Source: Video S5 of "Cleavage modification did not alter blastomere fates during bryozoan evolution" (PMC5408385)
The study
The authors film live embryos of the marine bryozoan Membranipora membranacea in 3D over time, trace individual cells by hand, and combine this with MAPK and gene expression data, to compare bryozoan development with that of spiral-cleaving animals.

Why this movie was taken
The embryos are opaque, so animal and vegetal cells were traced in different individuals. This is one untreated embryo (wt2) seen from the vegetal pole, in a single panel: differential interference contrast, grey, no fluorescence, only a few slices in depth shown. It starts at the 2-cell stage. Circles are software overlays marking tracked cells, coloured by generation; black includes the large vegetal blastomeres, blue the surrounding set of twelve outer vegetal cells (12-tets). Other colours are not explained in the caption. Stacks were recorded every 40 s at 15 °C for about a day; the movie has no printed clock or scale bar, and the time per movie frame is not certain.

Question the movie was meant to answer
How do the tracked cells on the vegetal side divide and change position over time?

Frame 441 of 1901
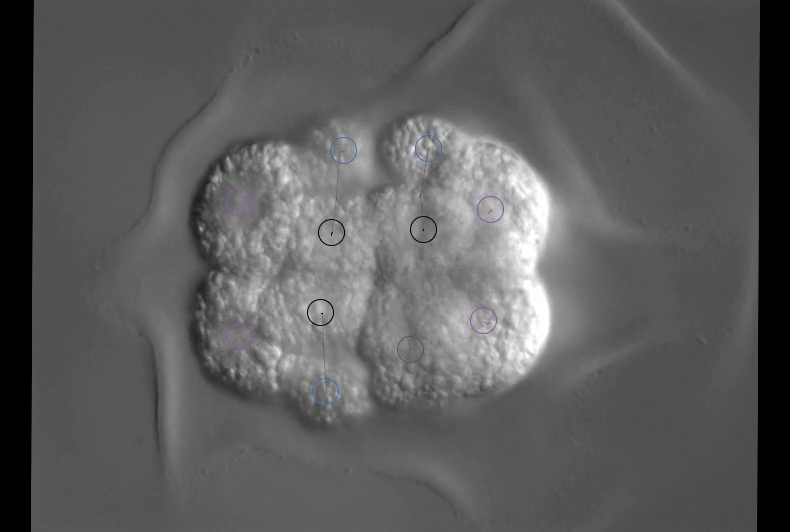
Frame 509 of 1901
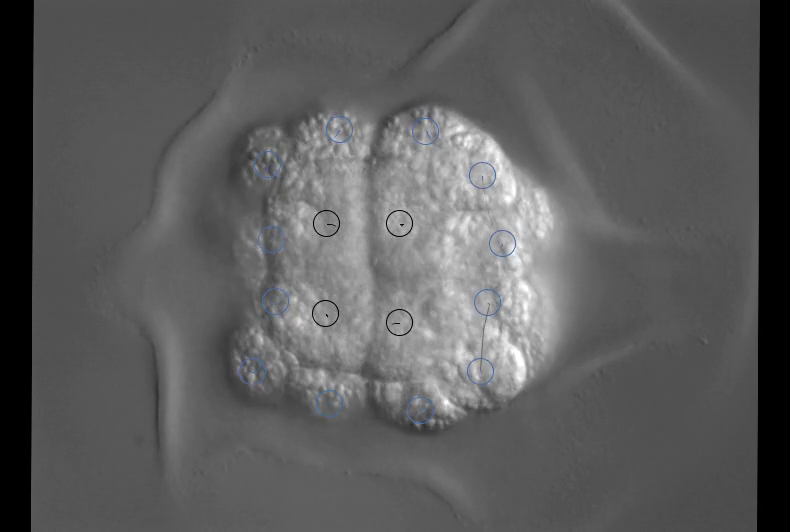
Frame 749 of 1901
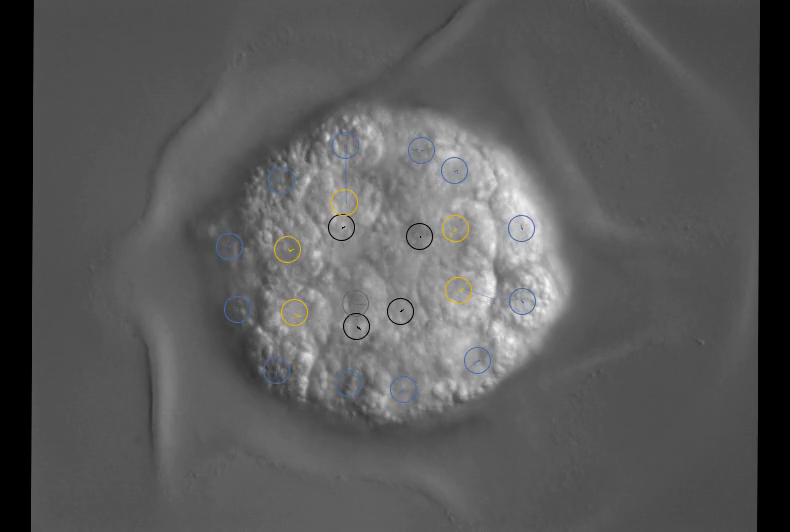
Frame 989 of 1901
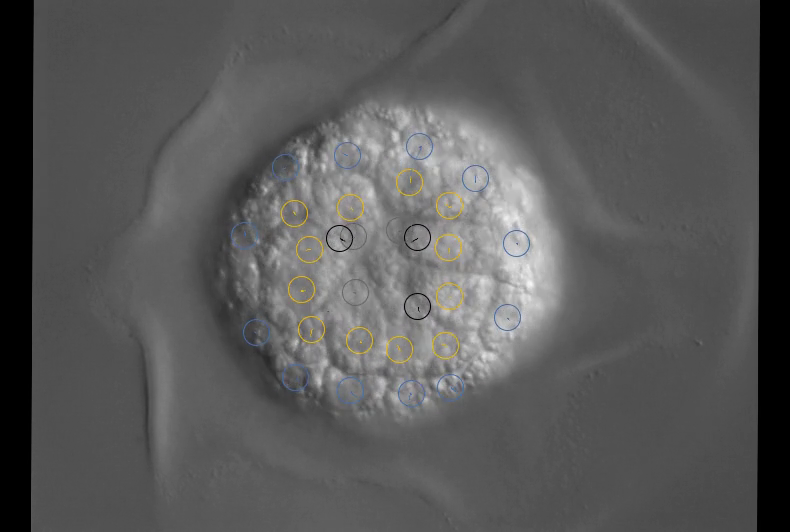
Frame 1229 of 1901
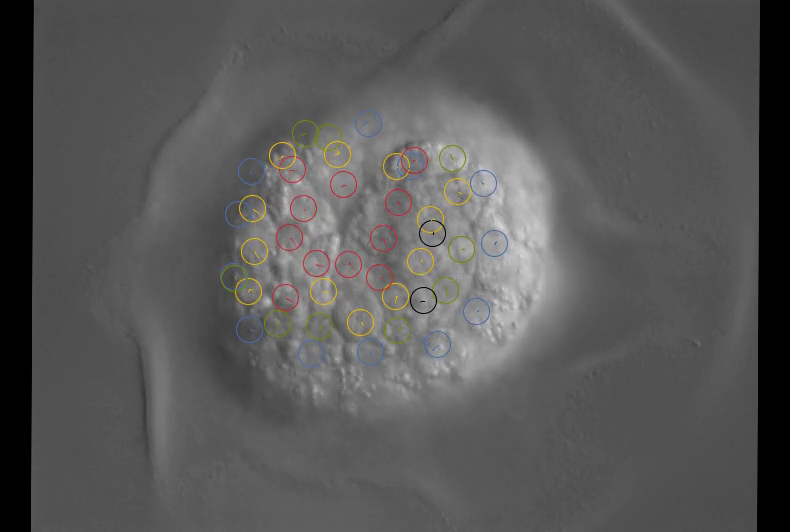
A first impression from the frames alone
One large vegetal blastomere divides hundreds of frames after its three counterparts. Seen: the other three large blastomeres gain partner circles around frames 733-765. The lower-right one keeps a single circle through 815, 869, 923, 978, 1032 and 1086, and its daughter track moves outward only around 1121-1141. The four were born within a few frames of each other, so its cycle is about twice as long. Inference: this is a quadrant-specific cell-cycle delay that may mark an organiser-like or mesendodermal fate in an otherwise nearly mirror-symmetric quartet. Established: delayed division of one quadrant's vegetal cell accompanies axis specification in several spiral cleavers. The delay could therefore be a shared timing feature without spiral geometry.

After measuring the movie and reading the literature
One large bottom cell divides hours late
In the one filmed bryozoan embryo studied here, one of the four big yolky cells, the rear one called 3D, divides about four hours after the other three, a delay that the source paper already reports.

The early bryozoan embryo looks alike in its four quadrants, so the first cell to fall out of step is worth noticing. The cause of the delay seen here is untested, and the raw images alone would not establish it: the cells are deep and yolky, and even the three divisions known to occur show no clear furrow.

What is seen is this. In one embryo, wt2, the four large vegetal cells are born together between movie frames 433 and 445. Three divide again near 731, 751 and 763. The fourth, 1 of 4, keeps a single track through 1117 and splits at 1121. At 40 s per frame that is a lag of about 4.1 h and a cycle about 2.2 times as long. The paper's tree for this embryo agrees: 3C and 3B near 11.2 hours, 3D near 15.3, although key points on the late 3D track are sparse. Support independent of the tracks comes from fixed, nuclear-stained embryos: 3A and 3C in mitosis while 3D is not, then 4a-4c beside an undivided 3D, then 4d and 4D.

Does it repeat? A completed late division is plotted in 2 of 4 embryos. In wt3 the cell is still undivided at least 2.3 h after its partners; wt4's track ends too soon to tell. None contradicts it. None of the three other movies opened marks the cell.

All this is in the source paper. Fig S5, made from this movie, labels the cell 3D; the Results state a 3.5 h delay; MAPK is active in 3D alone; and the Discussion likens the delay to Patella and Ilyanassa and suggests traits kept after spiral geometry was lost. The first reader's inference is the authors' own.

The inference holds only in part. Quadrant specificity and D identity are supported. An organiser role is not shown: inhibitor added before MAPK activation in 3D gave no axial defects, with the dose in doubt, and MAPK fades hours before 3D divides. Nor is a late 3D general among spiralians. In the snail Ilyanassa 3D divides earlier than its sisters, and micromere removal slows it to their schedule, partly apart from MAPK.

What remains is a detail. The quoted 3.5 h is close to wt1, whereas wt2 is nearer 4.1 h, and the trees show no completed 3D division in wt3 or wt4. A fixed ratio between cycles is possible, but two embryos cannot show it. I score the finding low.

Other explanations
1. Missed early division with an untracked deep daughter: Fig 8f shows one 3D nucleus when the other three have paired products, and Fig 8g the later 4D/4d. Live DIC of this embryo could not exclude it. About 2%.
2. Random late quadrant or a one-embryo oddity: 2 of 4 embryos show D late, 1 is consistent, 1 cannot decide, 0 contradict. wt2 does have an oddity of its own, a late 3c, and lags the other embryos. About 4%. Circularity is not a concern, since quadrants were named from later larval structures.
3. Delay from yolk load or cell size without fate meaning: vegetal blastomeres are called equally sized at 8 cells; 3D volume was not measured. About 15% as a contributing cause.
4. Altered playback or repeated frames: all four cells are compared in one movie and the time scale matches the tree. Under 1%.

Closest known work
PMC5408385 (opened, the source paper): same embryo, cell, delay and comparison. Left as new: only that wt2's lag is about 4.1 h rather than 3.5 h, and that the tree is itself in the supplement.
PMC10730015 (opened, passages): in the snail Ilyanassa 3D divides earlier than 3A-3C; removing the first quartet plus 2d delays it by nearly 5 h, to the 3ABC schedule. Same link of 3D, MAPK and cell-cycle timing, opposite direction; timing and MAPK respond separately.
PMC2676505 (opened, passages): Ilyanassa lineage with quadrant-specific mitotic timing; unequal cleaver.
Patella vulgata late 3D division: known here only through the source paper; original not opened. PMC4008618 and PMC7418201 seen as abstracts only.

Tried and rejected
Automatic detection of black rings: failed, mostly background hits. Furrows in contrast-stretched DIC: uninformative, because the three control divisions are not clear either, so the images neither confirm nor exclude an early 3D division. Reading 3D in Videos S1, S3 and S4: not individually marked. Literature searches returned no other bryozoan report of this timing; they cover open titles and abstracts only.

